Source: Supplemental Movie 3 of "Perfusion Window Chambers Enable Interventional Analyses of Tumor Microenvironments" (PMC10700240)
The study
The authors build a 3D-printed dorsal window chamber with microchannels, implant it in mice, and use it to image tumors in live animals while stains or drugs are perfused locally.

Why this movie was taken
It tests imaging of a locally given drug, taxol (paclitaxel, a tubulin inhibitor). C57BL/6J mice carried MC38-TagBFP2 tumors in the chamber. Taxol (10 µg/mL in PBS) was perfused, left 30 min and rinsed out. Confocal z-stack time-lapses were taken before and after. Three columns are labelled pre-taxol T=0, with taxol T = 60 min, and with taxol T = 80 min. Bottom row: merge of MC38 tumor cells (blue), anti-CD19 (green), anti-CD11c (red) and anti-Ly6G (white, neutrophils). Top row: one channel in grey, apparently Ly6G. Each column has its own h:min clock, and the clocks are not in step (the last frame reads 00:02, 00:35 and 00:27), so clips may loop separately. Frame interval is not stated; no scale bar is visible.

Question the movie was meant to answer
How do the neutrophils and tumor cells behave before and after local taxol, and do they differ between the columns?

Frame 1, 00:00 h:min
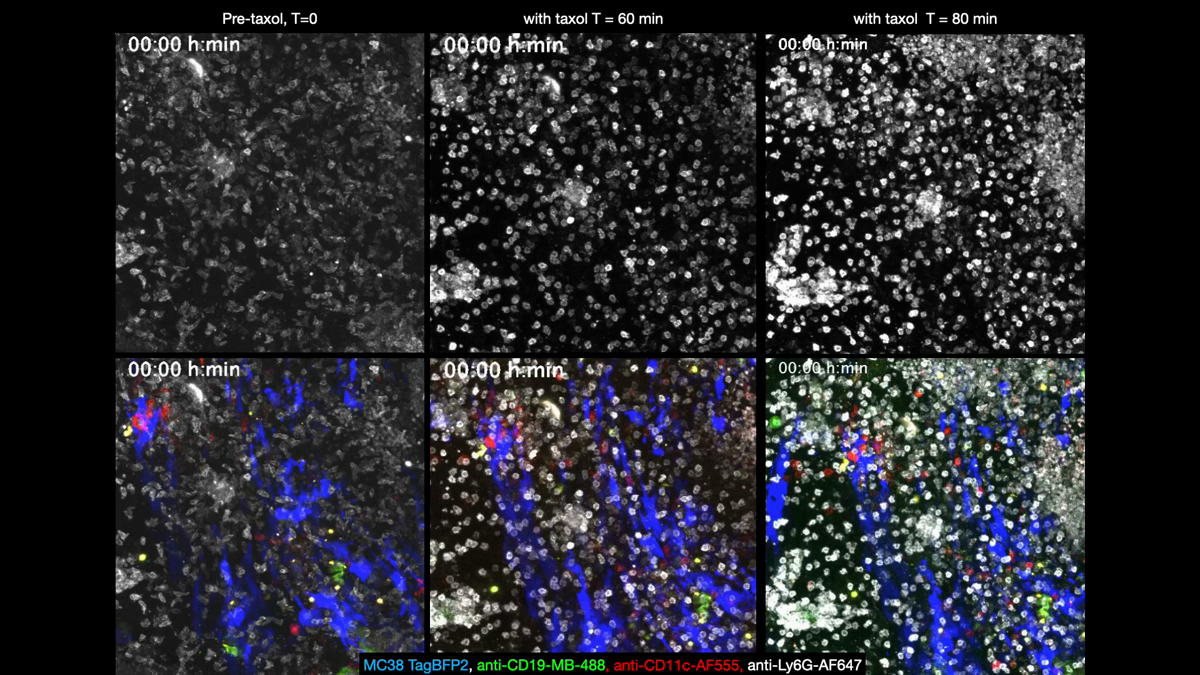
In this tumor in a living mouse, MC38 cancer cells form elongated strands, and a dense neutrophil infiltrate fills the space around them, with a few CD11c+ cells (dendritic cells or some macrophages) and rare CD19+ B-lineage cells. Anti-Ly6G binds the neutrophil surface, so each cell's outline shows its shape. Neutrophils crawl by pushing out an actin-rich front and contracting the rear through RhoA and myosin. Microtubules mainly help steer them: in other work, taxol disturbed the polarized actin and directed movement of neutrophils and T cells but did not slow them (PMC7900162). The experiment asks whether a brief local dose alters neutrophil behaviour here, and whether the tumor cells respond.

Before taxol, many neutrophils are elongated, bent or irregular, as expected of polarized, crawling cells, though one frame cannot show movement. At 60 and 80 min most are round rings, suggesting they have lost polarity. The tumor strands, CD11c+ cluster and CD19+ structure recur, so this is nearly the same tissue, and the strands remain intact. That is unsurprising: in implanted colorectal tumors, a related taxane raised tumor-cell death only over 20 to 48 hours (PMC3654962).

Ly6G is also brighter after taxol and dense neutrophil clusters stand out more, but further antibody binding, focal depth or display scaling could contribute. Without a vehicle-only column, perfusion, handling or elapsed time could also explain the rounding.

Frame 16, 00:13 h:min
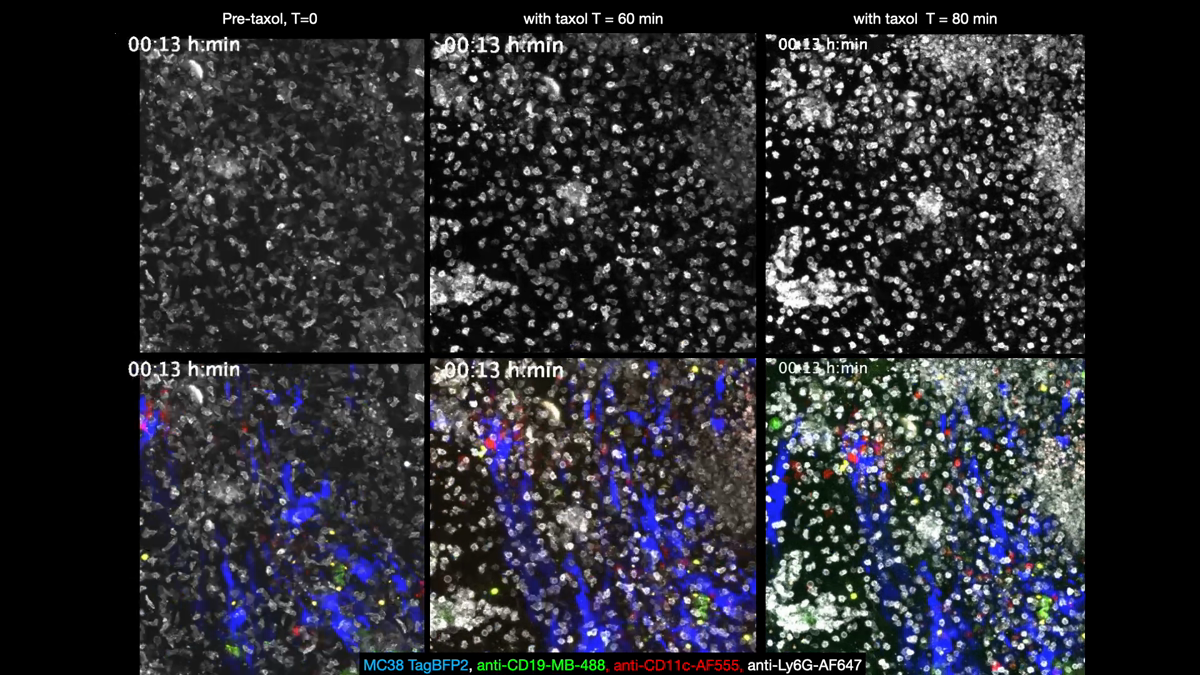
Before taxol, the neutrophils are behaving as motile, polarized cells. Over 13 minutes their arrangement around the tumor strands keeps changing, and individual outlines shift between bent, stretched and compact forms, with many still elongated. In each step of about 2.7 minutes only around one neutrophil in ten can be matched within a quarter of a cell diameter, which supports repeated front extension and rear contraction, though crowding and movement in depth also hinder matching. The central MC38 patch also changes outline, but this field drifts, so a shift in focal depth is more likely than tumor-cell crawling.

At 60 min after taxol, the neutrophils are slowed but not stopped: about half hold their place in each step, while others shift or exchange positions. Outlines lengthen slightly within the first 5 minutes and then level off, so the rounding is not absolute, probably because actin and myosin still work when microtubules are stabilized. A row of separate rings beside the large left cluster draws closer together without reaching farther out.

At 80 min the main clusters stay in place and most neutrophils remain compact, with roughly nine in ten holding position per step. The neutrophils are therefore clearly less mobile here than at 60 min. The tumor strands show no clear collapse in either post-taxol column.

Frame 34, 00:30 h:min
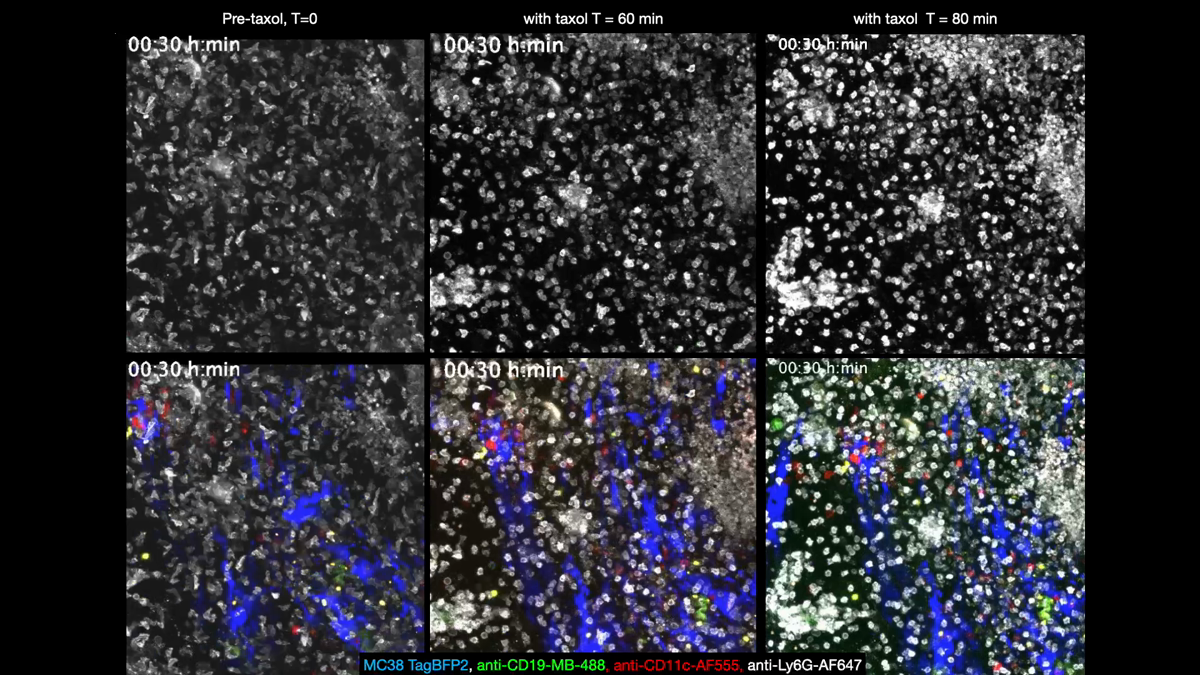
Before taxol, the neutrophils continue to remodel and redistribute for another 17 minutes. Many remain elongated or bent, and their local arrangement keeps changing around longer-lasting landmarks such as the CD11c+ cluster, which fits ongoing crawling, although crowding and drift still prevent reliable tracking. A dense group of small, compact Ly6G+ cells comes into view at the upper right from about 00:22, and the central MC38 patch loses its branched outline by 00:30. Changes in both cell types together point to a shifting focal depth more than to a recruitment wave. Dense neutrophil clusters may therefore have been present before taxol.

At 60 min, neutrophils stay compact but many still move, and only about half hold their place from one step to the next. The row beside the left cluster packs into a short arm by 00:16, then breaks into separate cells by 00:19 to 00:22, so its neutrophils are rearranging rather than accumulating. At 80 min, the clusters and over nine in ten rounded cells hold their positions in each step, consistent with weak polarity and little net migration. The MC38 strands remain intact after taxol.

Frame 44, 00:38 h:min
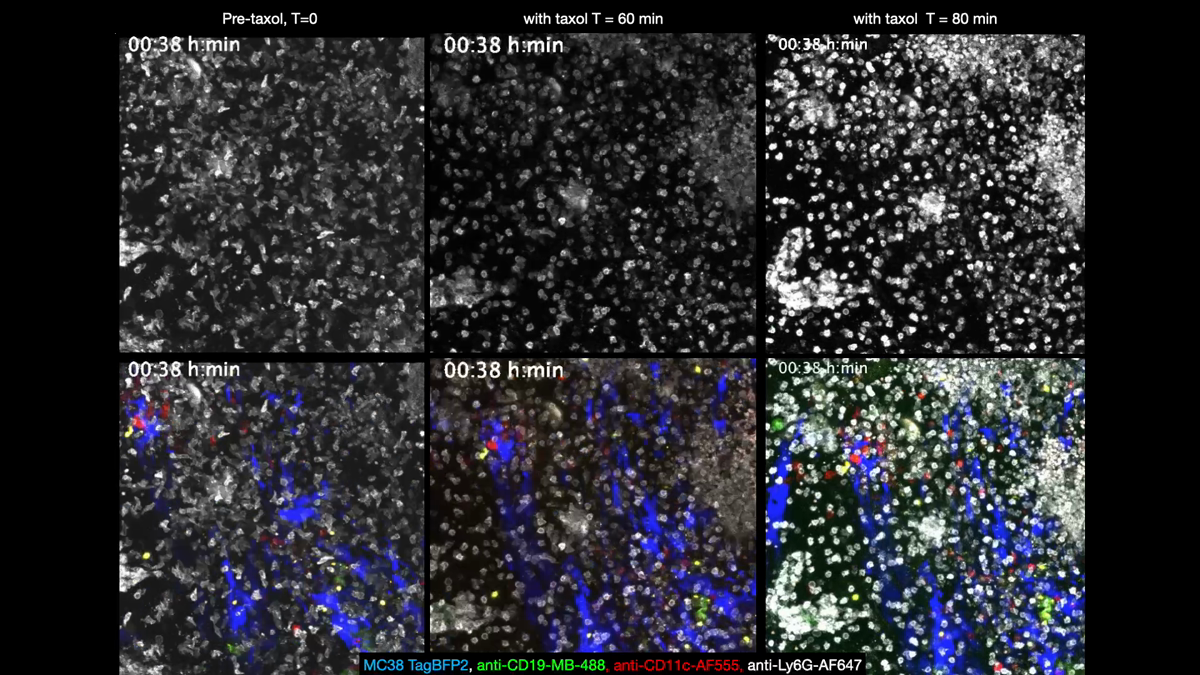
Before taxol, the neutrophils keep their mixed elongated and bent forms, and their arrangement around the tumor strands still changes, consistent with continued crawling. A dense cluster comes back at the left edge as the field slides sideways; it was already there at 00:00, so this is not cell traffic. The upper-right group fades and Ly6G outlines sharpen over the same minutes, probably a change in focal depth. The left-edge cluster and the one below and beside the CD11c+ cells lie roughly where clusters sit after taxol. Clustering therefore came before the drug, leaving rounding and slowing as the clearer differences.

At 60 min, neutrophils stay mostly compact, and about six in ten hold their place in each step. Ly6G dims across the whole field, most abruptly after 00:35, together with the MC38 signal, so loss of focus or light is likelier than neutrophil loss.

At 80 min, nearly every neutrophil keeps its position and outline from step to step, yet occasional cells shift. The tissue is therefore still being imaged live, and the stillness reflects real, near-complete arrest of neutrophil migration. No tumor-cell response is evident.

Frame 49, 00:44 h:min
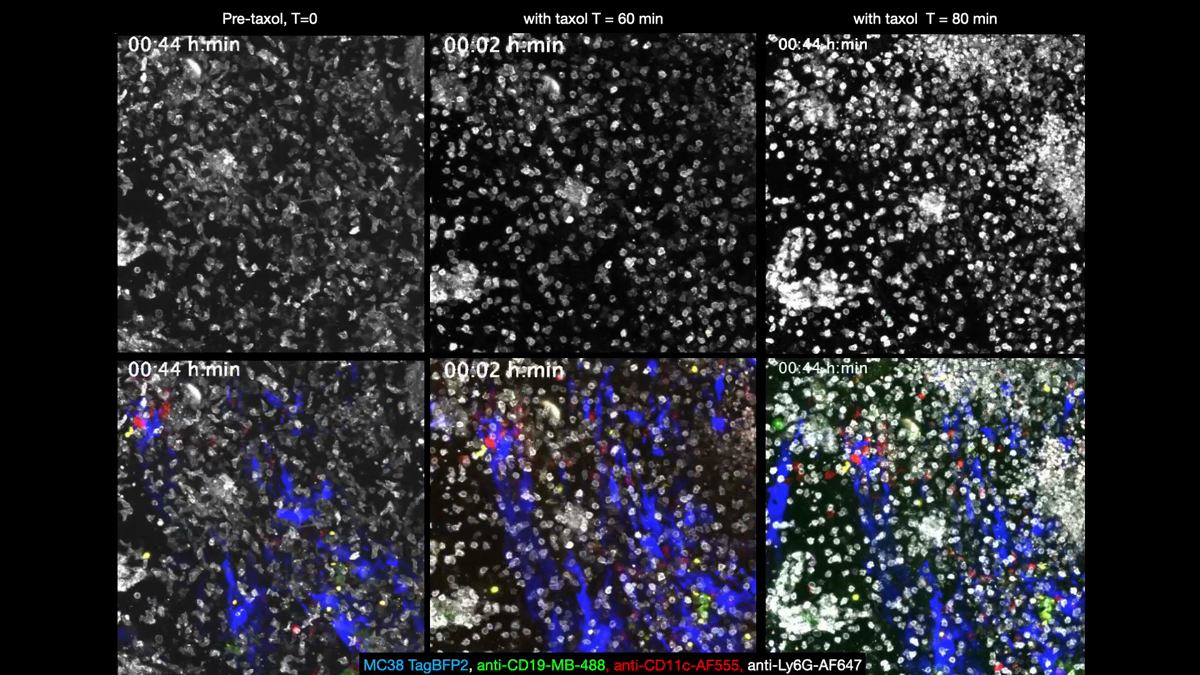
Before taxol, the neutrophils go on crawling and remodeling: bent and stretched Ly6G outlines still change position around the tumor strands. The central MC38 patch regains a forked outline, which supports the earlier reading that focal depth, rather than tumor-cell crawling, altered it.

The 60-min clip has restarted at 00:00, so its sudden brightening is not a biological recovery. The restart does allow a start-to-end comparison. The neutrophils are already mostly round at the start, so rounding arose before this clip. The MC38 strands and central neutrophil cluster hold nearly the same places over 38 min. However, a broad sheet of small, compact Ly6G+ bodies beside the strands on the right is faint at the start, evident at the end, and dense in the 80-min column. Relative to the rest of the field its Ly6G rises by about 60% over the clip. Continued antibody labelling, a local depth shift or newly arriving neutrophils could explain this, and no inflow is seen.

At 80 min, the neutrophils are almost stationary while the clock advances, with only rare cells shifting. Since the clip is still live, this is evidence that migration has nearly stopped, though not of why.

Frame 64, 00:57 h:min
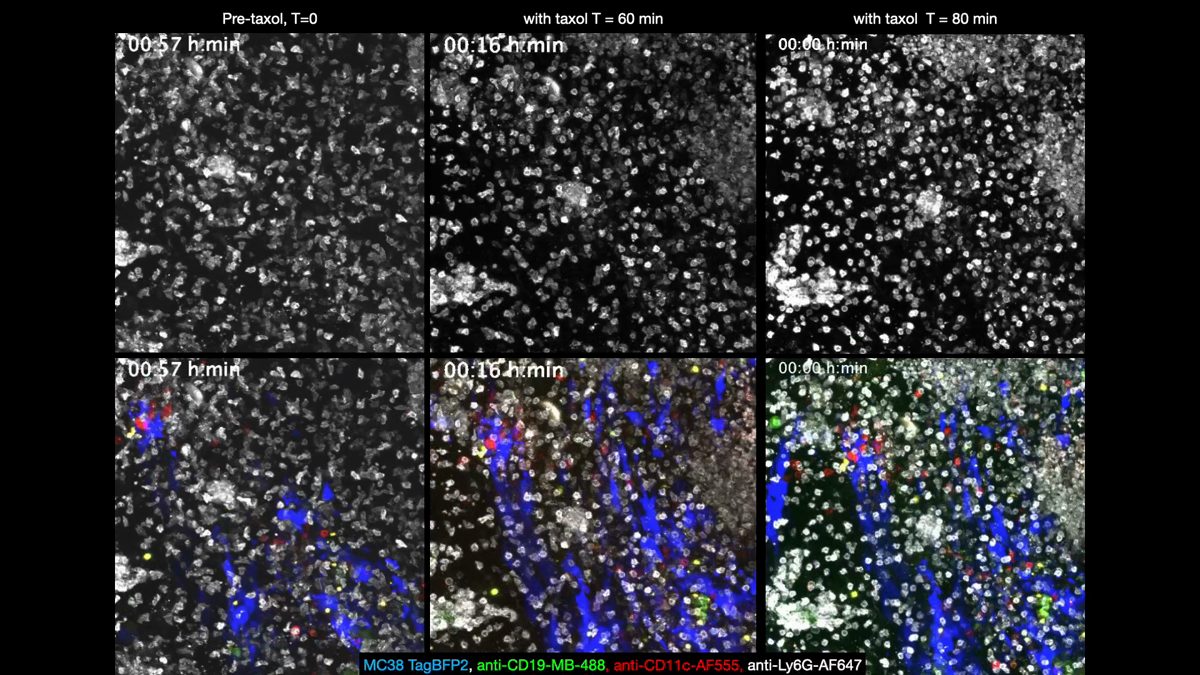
Before taxol, the neutrophils still crawl and reshape: bent and stretched Ly6G outlines are common through about 00:52, and their positions keep changing around the steadier central cluster. By 00:57 more of them look compact, though still more irregular than the post-taxol rings. The shortening is modest, with the median length-to-width ratio slipping from about 1.8 to 1.7, compared with 1.4 to 1.5 after taxol. Elapsed time might therefore account for a part of the rounding. The MC38 patch loses its fork and the strands above it fade, so a depth change may contribute.

At 60 min, the replay shows neutrophils shifting among their neighbours, and the row beside the left cluster drawing into a tighter arm by 00:16. The right-hand Ly6G+ sheet emerges while MC38 strands barely change. That makes a large focal shift less likely, but no inflow is visible, so recruitment remains a guess.

At 80 min, nearly all neutrophils held their places up to 00:55, with a few creeping, and then the clip restarted. Compared with this start, the clip's end had a brighter sheet, while the left cluster kept almost the same form. Since the neutrophils barely moved, the brighter sheet probably reflects added labelling rather than arrival.

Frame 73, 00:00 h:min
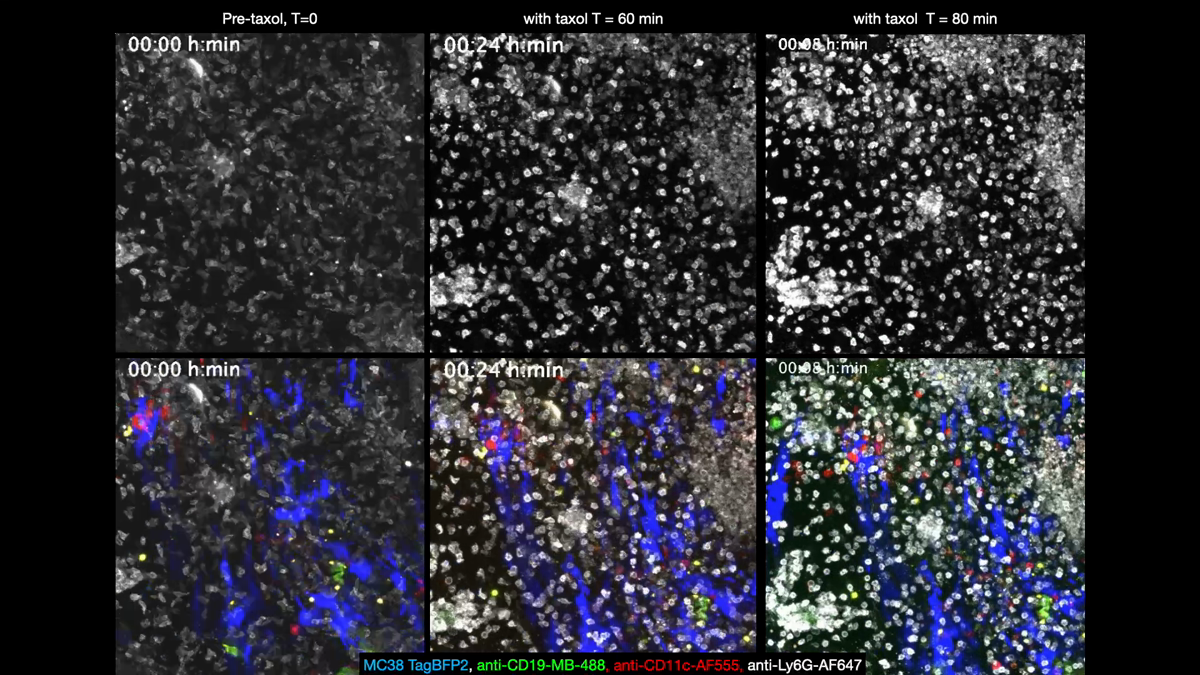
The neutrophils end the pre-taxol clip slightly more compact than they began it. At 01:00 to 01:03 the MC38 strands and central patch come partly back into view, so the optical section is probably nearer its starting depth, and neutrophil outlines are still on average a little shorter, although stretched cells remain. The clip then restarts, and its first cells are thinner and more bent. Depth may not be the whole cause, but the change is only about a third of the difference seen after taxol. Phototoxicity, anaesthesia or anti-Ly6G itself could weaken polarity; antibody binding to Ly6G has been reported to attenuate integrin-dependent neutrophil migration, but movement within tissue is largely integrin-independent (PMC8302578). Ly6G is also brighter at the end than at the start, so part of the post-taxol brightness probably reflects continued antibody binding. The central cluster is present at the start, though fainter, so it predates the drug.

At 60 min, the left cluster's sideways arm breaks into separate cells by 00:22, and isolated neutrophils around it also shift, so rounded cells are still rearranging. The right-hand Ly6G+ sheet becomes clearer without visible inflow. At 80 min, the round neutrophils and clusters barely change over 8 minutes. The MC38 strands remain intact in both.

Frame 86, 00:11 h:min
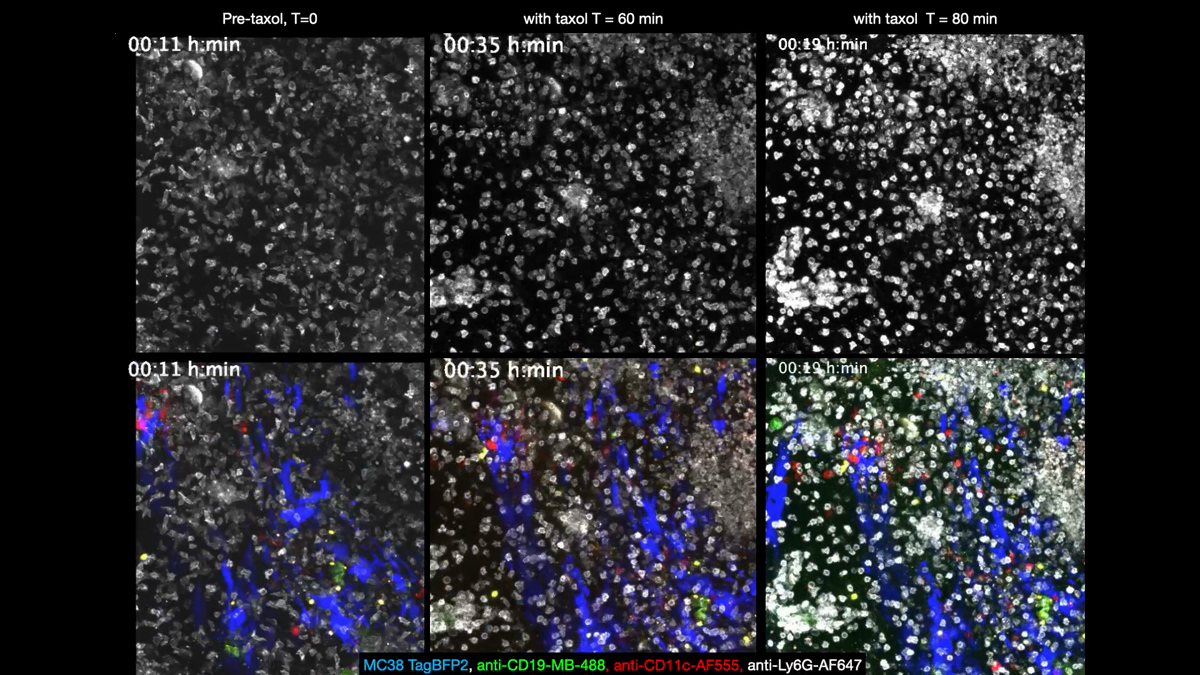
Before taxol, the replayed opening again shows neutrophils crawling. Within each 2 to 3 minutes, bent and stretched Ly6G outlines change shape and place so much that few can be matched, while the CD19+ structure and small bright bodies near the MC38 strands keep their relative positions. Whole-field drift therefore cannot explain the neutrophil turnover, which fits fast, actin-driven migration, with some cells probably moving through the section in depth. The central MC38 patch becomes more forked, again probably a depth effect.

The left neutrophil cluster is present at 00:00, in the same position relative to the CD11c+ cells as after taxol, then is lost as the field edge shifts, so the cluster predates the drug.

The two post-taxol columns differ. At 60 min, rounded neutrophils still move: only about four in ten are found in place after 16 minutes of this later part of the clip. At 80 min, about eight in ten stay in place over a similar time, and clusters hold. Migration is therefore reduced at 60 min and nearly stopped at 80 min, though this does not prove that taxol caused it.

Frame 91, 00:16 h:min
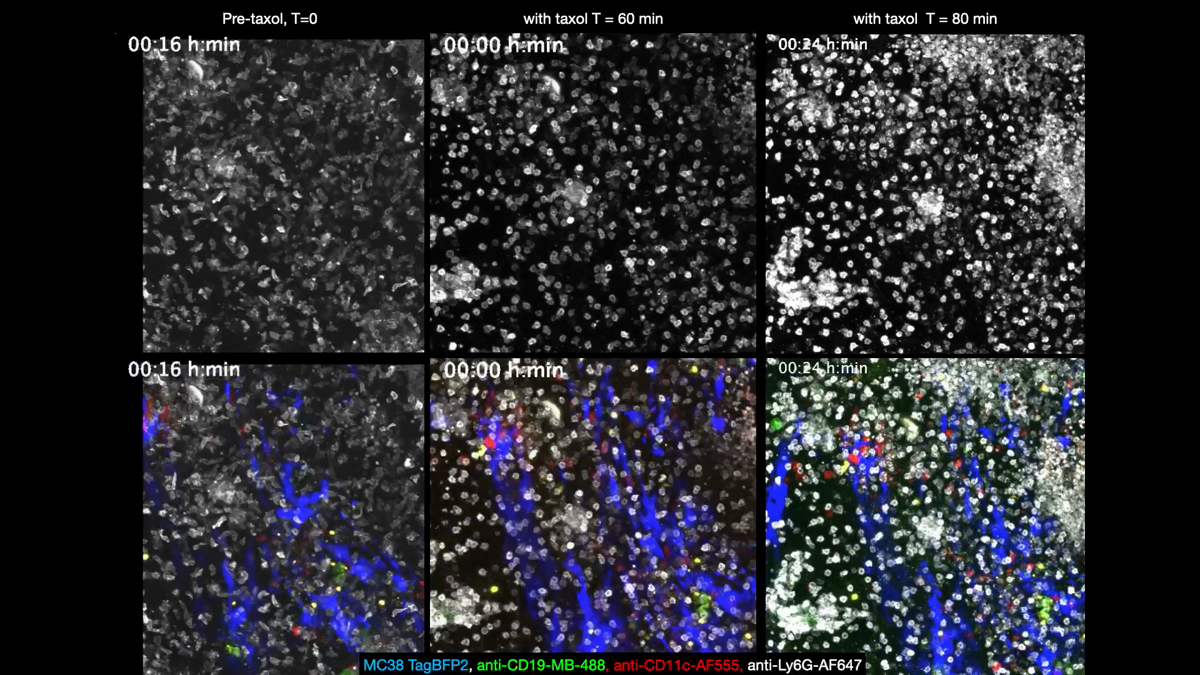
Before taxol, the neutrophils keep crawling: over these five minutes bent and stretched Ly6G outlines again change shape and place around a central neutrophil cluster and forked MC38 patch that both persist.

The 60-min clip ends at 00:38 and restarts, giving a second end-to-start comparison. At the end, more neutrophils are indented, short-armed or pressed against neighbours; at the start, most are separate, smooth rings. Their outlines had lengthened only slightly, and mostly within the first 5 minutes, so this is weak evidence for recovery. Actin can probably still drive small protrusions without dynamic microtubules. The weaker, blurrier Ly6G signal at the end adds uncertainty.

At 80 min, clusters hold and nearly all cells stay round and in place from 00:19 to 00:24. The labels cannot both mark clip starts without overlap, yet the cell arrangement settles the order: the 80-min field resembles the end of the 60-min clip far more than its start. The 80-min clip therefore follows the 60-min one, and the neutrophils have become stiller with time rather than recovering after the rinse. MC38 strands again show no collapse.

